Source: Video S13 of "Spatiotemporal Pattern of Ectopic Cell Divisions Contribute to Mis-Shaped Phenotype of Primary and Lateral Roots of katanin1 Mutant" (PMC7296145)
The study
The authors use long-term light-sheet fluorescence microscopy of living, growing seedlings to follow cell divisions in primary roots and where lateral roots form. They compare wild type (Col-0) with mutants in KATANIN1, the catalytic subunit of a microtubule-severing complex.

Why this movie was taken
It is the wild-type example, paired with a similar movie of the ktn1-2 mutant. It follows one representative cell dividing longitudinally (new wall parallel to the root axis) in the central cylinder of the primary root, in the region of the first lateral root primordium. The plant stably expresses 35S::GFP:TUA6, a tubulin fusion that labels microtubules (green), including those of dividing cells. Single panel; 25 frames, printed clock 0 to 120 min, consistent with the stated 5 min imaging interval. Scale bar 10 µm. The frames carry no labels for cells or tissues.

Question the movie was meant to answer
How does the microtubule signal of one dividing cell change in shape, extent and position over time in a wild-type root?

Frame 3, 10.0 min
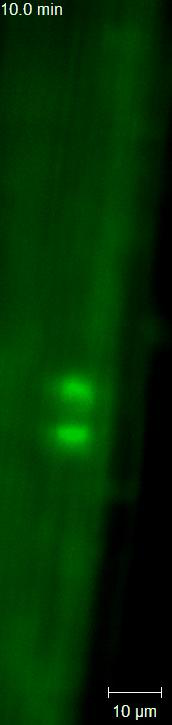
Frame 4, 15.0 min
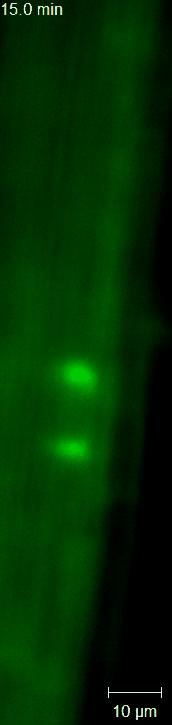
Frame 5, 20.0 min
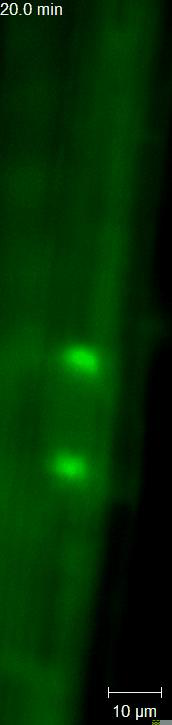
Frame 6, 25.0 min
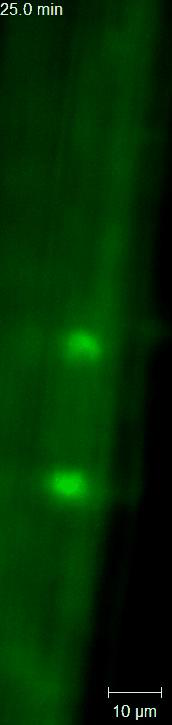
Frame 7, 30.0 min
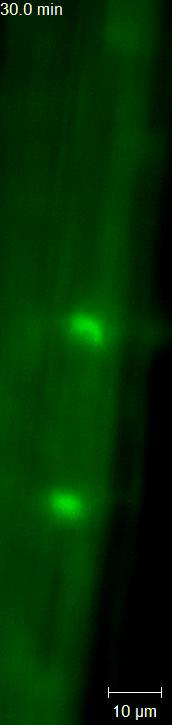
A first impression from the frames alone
Fronts travel at nearly constant speed over 50-69 µm and finish independently, about 30 min apart. Seen: each front moves about 0.55-0.7 µm per minute until close to where it stops. One stops at about 80-85 min, the other at about 115 min, and loss of the first neither stops nor clearly speeds the second. The front that goes farther loses tubulin signal from about 50 to 80 min without matching slowing. Known: phragmoplasts expand by local assembly ahead and disassembly behind. Inference: local turnover at each front, rather than total polymer or a whole-cell timer, may set speed, and termination is decided locally; the delay would follow from an array starting off-centre in a cell nearly 120 µm long. One cell, with unlabelled walls, cannot establish this.

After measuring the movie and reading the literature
Division fronts keep steady pace, finish separately
In one long wild-type root cell, the two ends of the wall-building machinery travel apart at the same steady speed for about an hour; one end finishes about half an hour before the other, and in this cell its partner's pace does not change.

Two needed tests cannot be run: no wall marker shows what ends each front, and no front was ablated. A third came out partly against the finding: in other cells, 11 of 14 surviving fronts slow a little after their partner stops.

When a plant cell divides along its length, the machinery that lays down the new wall, the phragmoplast, opens into two bright edges that move to opposite ends of the cell. In this wild-type cell both edges move at about 0.65 µm/min once drift is removed (upper 0.647-0.658, lower 0.648-0.651). The lower stops at 80-85 min, the upper near 115. Upper speed is the same before and after the first stop (0.656 and 0.657). The observation is real. Its weakest part is the dimming: the far edge loses about 31% from a local peak, but the other loses about 20%, with depth uncontrolled.

Steady advance repeats in 14 of 16 wild-type and 30 of 37 ktn1-2 arms. Ends differ by at least 15 min in 5 of 9 wild-type and 14 of 18 mutant pairs; the longer arm ends last in 5 of 5 and 13 of 14 of those. Sister speeds agree within 0.05 µm/min in 8 of 9 and 13 of 18 pairs. Video 14 agrees: 0.538 and 0.537.

So separate stopping, with the delay set by an off-centre start, is well supported in these movies; wall contact as the trigger is inferred. That local turnover alone sets speed is not established. Longer arms are faster (rho 0.77, 27 arms; 0.64, 59 arms), one of the first reader's refuting outcomes, although the trend loses significance in matched or trimmed windows. Sister matching also shrinks once arm length is allowed for (0.38, 0.36). Brightness does not predict faster movement. A shared pool predicts a faster survivor: 0 of 2 wild-type and 2 of 12 mutant survivors are faster. Survivors often brighten (2 of 2, 9 of 12), but not beyond controls.

The authors already plot the core result: Figure S7B is a kymograph of this cell with two straight arms ending near 80 and 115 min, used in the text only to say the mutant is slower. The same laboratory's 2017 paper says one edge may reach the wall while the remaining edge continues. Tobacco cells follow constant area growth instead; linear advance in a narrow cell is expected (inference).

What is left is modest: sister edges are closely matched in speed, and whether cell length sets that speed remains open.

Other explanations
1. A cell-level factor (size, age, tissue, supply) sets the speed of both edges, with only termination local: about 50% as an account of speed. For: sister matching (intraclass correlation 0.90 in 9 pairs, 0.85 in 18) and the length trend. Against: after regressing on arm length the matching falls to 0.38 (p 0.17) and 0.36 (p 0.03); identical local machinery would also give matched edges.
2. Shared limited tubulin or vesicle pool: about 10%. Predicts a faster survivor. Against: 0 of 2 wild-type and 2 of 12 ktn1-2 survivors are faster. For: 9 of 12 ktn1-2 and 2 of 2 wild-type survivors brighten, though not beyond controls (1.24 against 1.09, p 0.11; wild type 1.09 against 1.10).
3. Whole-cell timer ending both edges together: about 10%. Against: 5 of 9 wild-type and 14 of 18 ktn1-2 pairs end at least 15 min apart. For: 4 of 9 and 4 of 18 do not, though mostly with similar arm lengths.
4. Drift, splicing, saturation: under 5% for speed and stops. Depth, projection or bleaching: about 40% for the dimming.
5. A front leaving the imaged volume rather than ending: about 5%; both slow first and fade inside the frame.

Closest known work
Nearest: PMC5443160 (opened), same laboratory, GFP-TUA6, petiole epidermis. It measures phragmoplast distance and rate (20 Col-0, 45 ktn1-2 cells) and says the phragmoplast sometimes reaches the parent wall asymmetrically while the remaining leading edge continues. Same: unequal finishing. Left as new: separate speeds for sister edges over long distances, and before/after comparison, at least in the passages read.
PMC2490694 (opened): tobacco BY-2 plates modelled as constant area increase, diameter with square root of time. Differs: linear advance here, in a narrow cell.
PMC4171706 (opened): phragmoplast guidance; passages found gave no front speeds.
PMC7866812 and PMC11074315 (not opened; abstracts): katanin and α-Aurora effects on phragmoplast expansion or organisation.

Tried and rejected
Rejected by test: duplicated or spliced frames; drift as the source of steady speed; faster survivor after the sister stops (0 of 2 wild-type, 2 of 12 ktn1-2); brightness driving speed (within-arm median rho 0.20 and -0.14).
Dropped or narrowed: 'the survivor is unaffected' is kept for Video 13 only, since 11 of 14 survivors elsewhere slow; 'most divisions finish apart' is only 5 of 9 in wild type; cell-specific speed weakened by length control. The 75-min gap in one Video 9 pair was a lingering track; by arrival time it is 45 min. Non-steady arms: 2 of 16 wild-type, 7 of 37 ktn1-2.
Not used: Video 14 registration, which jumped by up to 38 px, so its upper-arm slowing (0.538 to 0.469) is listed but not interpreted. A first pairing of Video 9 tracks 3 and 7 was wrong and replaced by 4 and 7. Pairing was automatic, checked by eye only in part of Video 9.

